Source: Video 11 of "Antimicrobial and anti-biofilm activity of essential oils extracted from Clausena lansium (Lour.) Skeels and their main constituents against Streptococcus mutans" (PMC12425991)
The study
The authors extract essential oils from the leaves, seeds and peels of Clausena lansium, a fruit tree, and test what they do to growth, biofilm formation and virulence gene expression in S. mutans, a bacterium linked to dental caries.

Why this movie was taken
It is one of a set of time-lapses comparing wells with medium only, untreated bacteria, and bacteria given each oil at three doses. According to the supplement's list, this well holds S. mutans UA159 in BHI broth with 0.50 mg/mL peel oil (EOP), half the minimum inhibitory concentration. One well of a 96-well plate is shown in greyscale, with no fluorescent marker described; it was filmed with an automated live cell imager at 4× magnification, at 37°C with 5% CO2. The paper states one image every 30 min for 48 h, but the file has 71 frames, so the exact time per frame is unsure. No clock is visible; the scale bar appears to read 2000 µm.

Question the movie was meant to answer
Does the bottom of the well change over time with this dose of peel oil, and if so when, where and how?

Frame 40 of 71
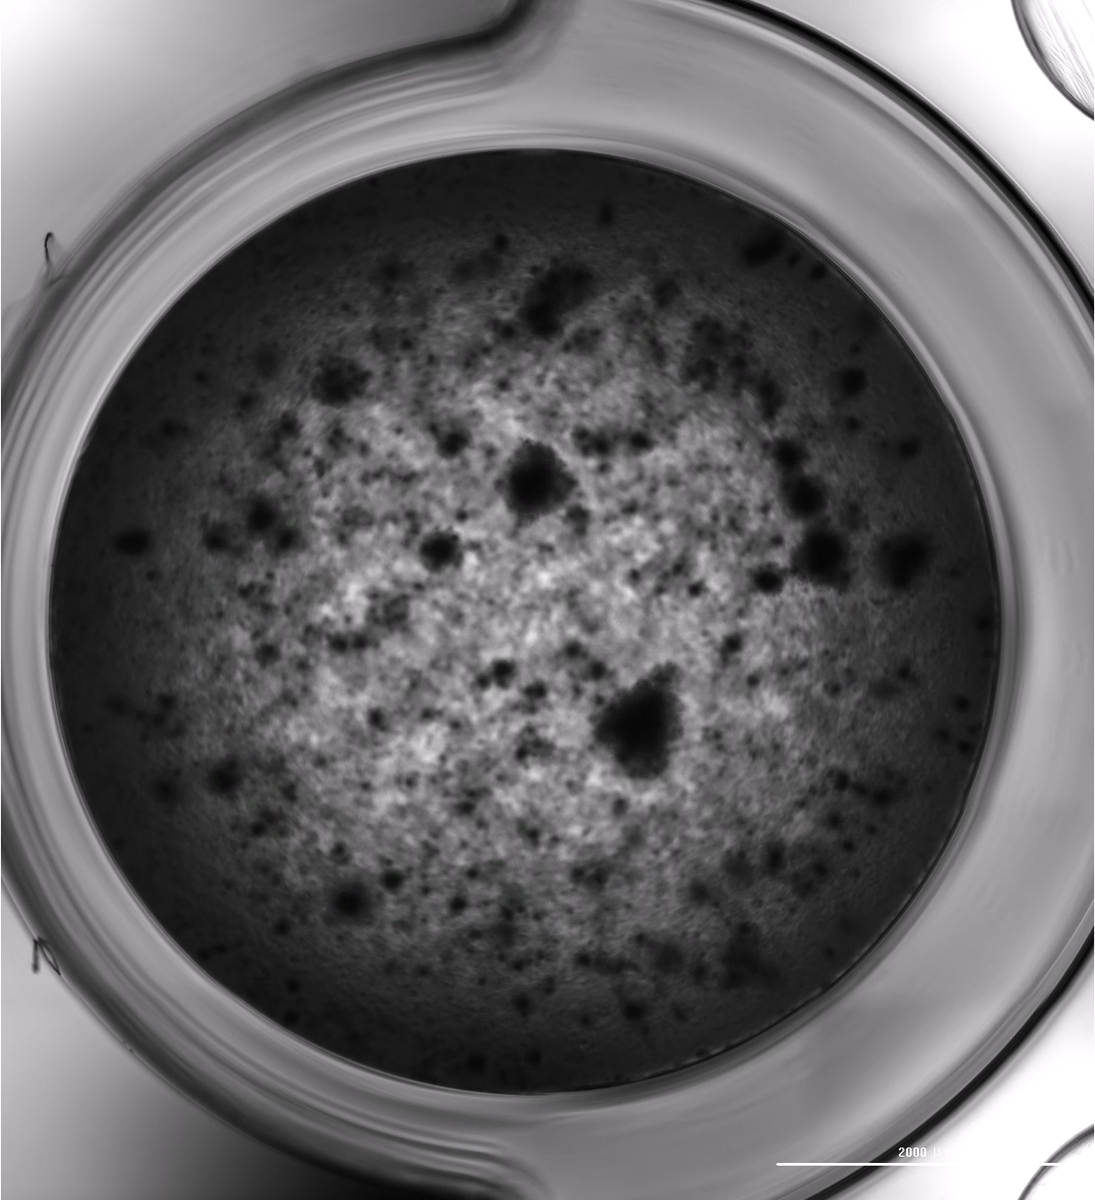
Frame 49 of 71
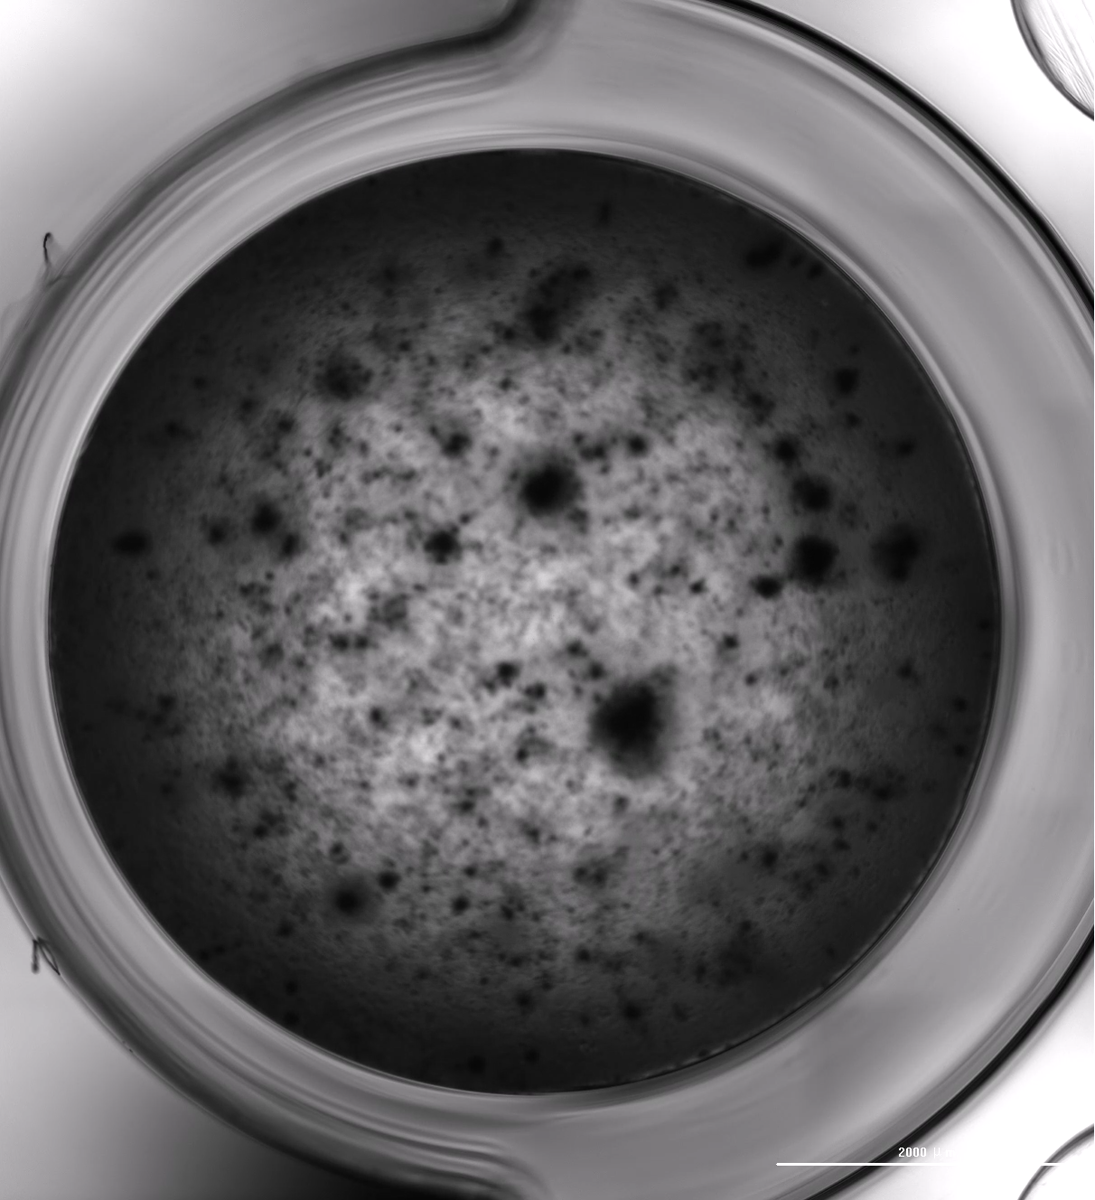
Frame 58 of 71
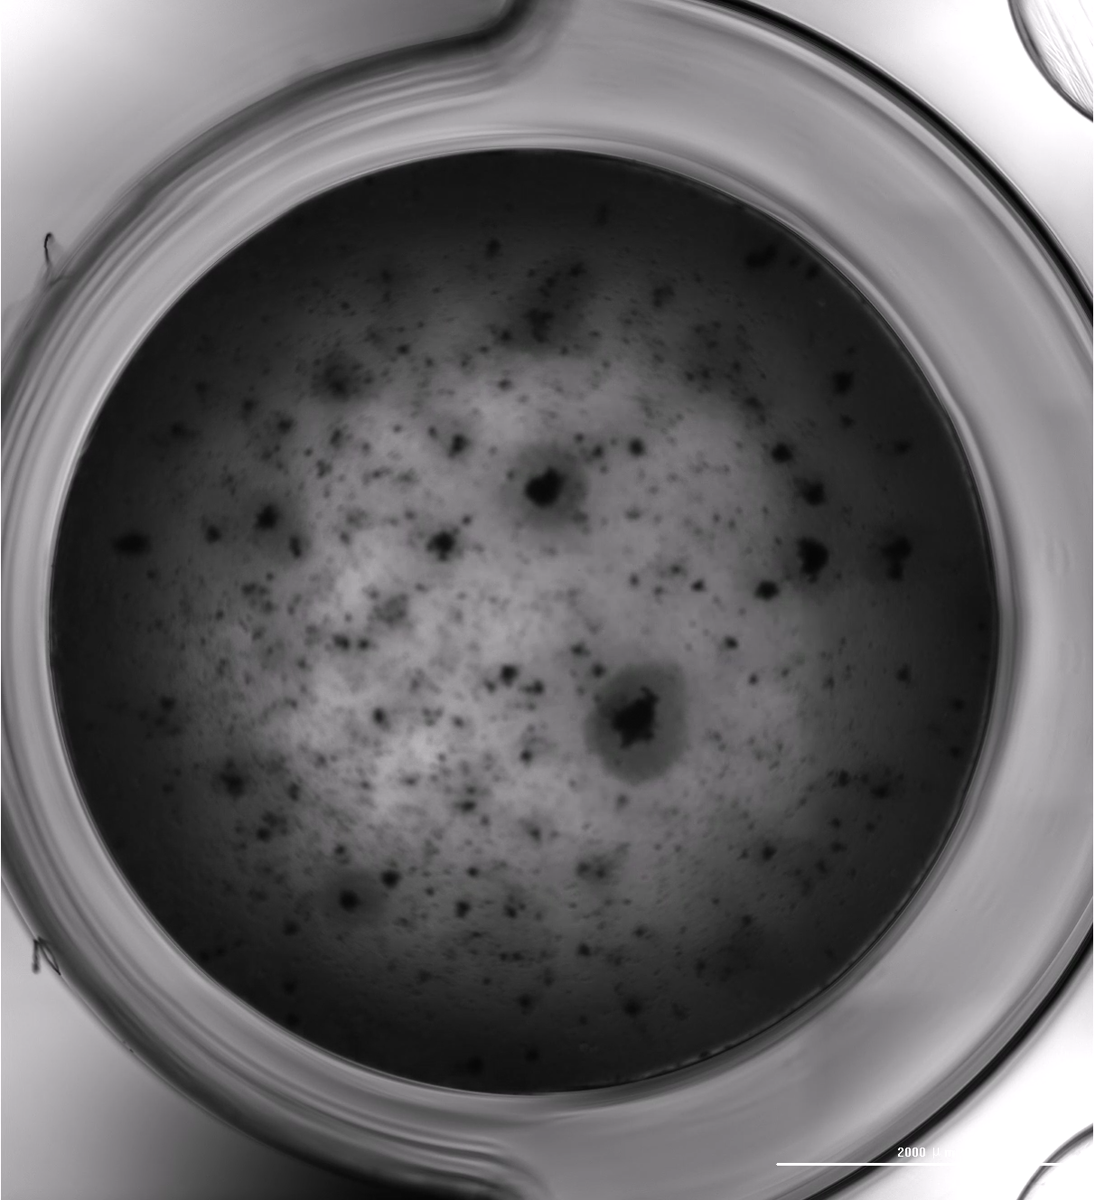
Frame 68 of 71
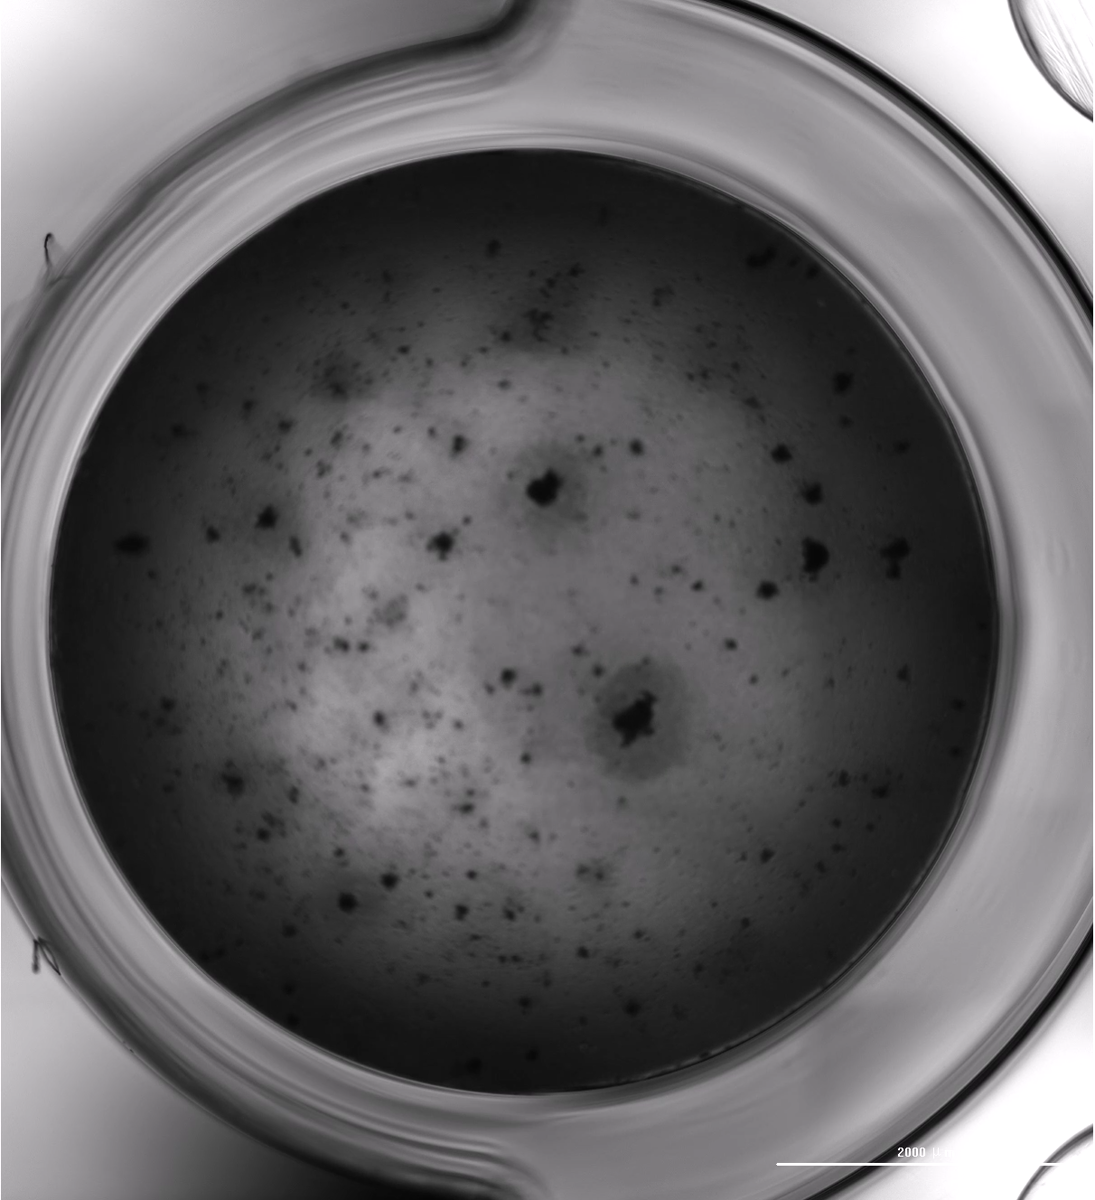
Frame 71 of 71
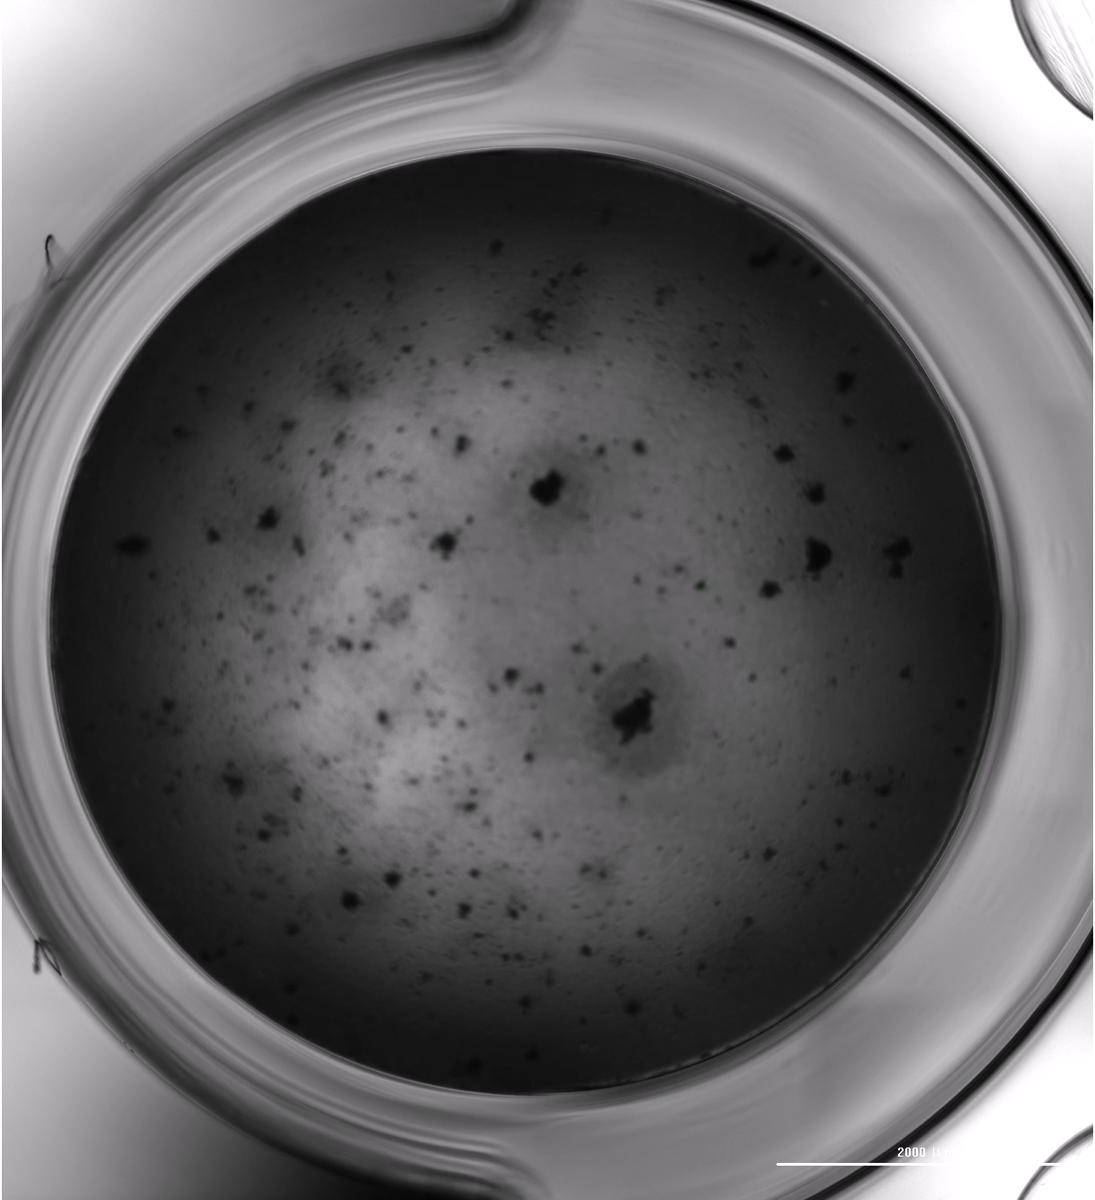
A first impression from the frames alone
A smoothing front crosses the carpet and erases fine grains while compact clumps survive. Seen: the mottle disappears first beside the large aggregates and the row, and the smooth zone then extends toward the opposite side. By frames 67 to 71 it has a soft curved boundary, with mottle and brighter floor surviving beyond it. Small compact clumps inside the zone stay dark and sharp. Inference: starvation or acid acting equally everywhere should loosen the carpet everywhere at once. An advancing boundary suggests something released or depleted locally, such as a lytic or matrix-degrading factor, an acid gradient, or shed cells burying the texture. Known: S. mutans is non-motile and has cell-density signalling linked to lysis; neither is shown to act here.

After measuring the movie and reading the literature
Bacterial mounds slump and dim nearby floor
In one well treated with peel oil, the grainy layer of Streptococcus mutans loses its texture across the floor within a few frames, and a slowing grey zone then spreads from around the large mounds to about mid-well; mounds also smear into grey veils in one of five other wells examined.

Two limits come first. No available test shows what the spreading grey layer is or what starts it, and the test tying it to the mounds did not reach significance in this well: 4 of 46 rotated or mirrored maps did as well.

The late change is real, but the first reader joined two events. First, the granular carpet loses its mottle. Growth, read as lost light, levels off near frame 35 and texture falls from its peak at frame 36. With dark clumps masked, every sampled position passes half-loss, mostly between frames 50 and 57. The right leads by a few frames, yet the left also loses more than half. This is not a front that erases one side and spares the other.

Second, a dim zone spreads. Its first patches lie at the large mounds and right-hand row near frame 55; they merge, and the left edge advances, slows and ends near mid-well. The floor behind is darker. The two largest mounds become grey discs around ragged cores. Pooled mound density falls from 0.81 to 0.56 while the surrounding ring rises from 0.286 to 0.356 and the well mean changes little. Redistribution fits, but dense mounds saturate the measure, and a dip in the total plus lower density at the left leave room for some lysis.

Mound-to-veil change is seen in 2 of 6 wells opened. In Video 8 granular mounds swell, smooth and blur at frames 48-56, leaving compact grains. There the final pattern beats all 46 nulls, although mounds were already spreading in the reference frame, and the texture peak comes while density is still rising. Thus a strict 'after growth stops' rule holds only for the main well. In both wells the darkest direction departs from the mound centroid, so well-specific flow stays a serious rival. Videos 5 and 10 keep their mounds, the blank is empty and the untreated well is opaque.

Loosening of weakly held material, followed by slumping from mounds, is the best account at about 60%. A travelling lytic signal is not required, though a loosening factor is not excluded. Starvation, acid and oil are untested causes.

Figure 2 pictures the end state; the text does not discuss it. Late breakup of bacterial clumps is known in Pseudomonas, and late detachment in ageing S. mutans biofilms. What may be new is only the filmed mantle-and-core slumping in these two wells. The unreleased duplicates, side views, live/dead stain and pH would decide it.

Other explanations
1. Locally released lytic or matrix-degrading factor advancing as a front (first reader). For: right-before-left lead, dim patches starting at mounds, small dip in total density. Against: half-loss nearly synchronous, far left loses mottle too, zone behind the edge is darker, not clearer. A factor that only loosens, or speeds loosening nearby, is not excluded. About 12%.
2. Well-wide loosening, with convection, meniscus or tilt making one side darker. For: x explains much of the timing (plane R2 0.55 against 0.23 for distance), and dark directions do not match mound centroids. Against: dark direction differs between Videos 11 and 8, so not one shared plate tilt; first patches sit at mounds. A well-specific flow remains open. About 20%.
3. Focus, exposure or stitching artefact. Against: stable outside brightness, no drift, weak coupling to outside sharpness, edge moves while tile seams are fixed. About 3%.
4. New growth of a smooth lawn over the grains. For: total density rises 0.300 to 0.323 after frame 51. Against: mounds lose density as their ring gains. About 5%.

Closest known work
Nearest in kind: PMC2677461 (opened): P. aeruginosa aggregates and attached biofilms disperse when a substrate runs out, OD rising without growth. Same: clumps come apart late in batch culture. Differs: motile species, mainly mixed cultures, trigger measured.
Nearest in species: PMC9431626 (opened): ageing S. mutans biofilms give a nonadherent detached fraction; amyloid formation of adhesins proposed to help detachment. Same: static S. mutans, late loosening. Differs: compared 1- and 5-day samples; the passages read describe no time-lapse or spreading zone.
PMC13101519 (opened): looser chains without sucrose, dense clusters with it; liquid regions inside sucrose biofilms. The passages read do not describe late slumping.
PMC12211075, PMC6997555 (search results only): Com-induced autolysis; lrgA regulation. PMC5556044, PMC7687742 (search results only): agent-induced detachment.
Left as possibly new: the filmed mound-to-veil change with surviving cores in S. mutans under sub-inhibitory oil, in 2 wells.

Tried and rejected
Distance to mounds alone as timer of mottle loss: weak (R2 0.23). Darkening half-time against mound distance: no relation (rho -0.08) and little with x (-0.18); fixed-threshold arrival does show an order (10% drop by frame 56 at 8-40 px, 58 at 40-80 px, 62 at 80-120 px, never beyond), but deeper final dimming near mounds could produce that order without a travelling edge. Rotation/mirror null: passes in Video 8, fails to reach significance in Video 11; nulls are correlated. Hand-entered lower-mound point in checks was off (about y 790 against segmented 725); segmented masks in a check avoid this but include dark areas other than obvious mounds. Video 2's abrupt exposure of floor between frames 48 and 50 looks like a sheet detaching or shifting and is not a match.

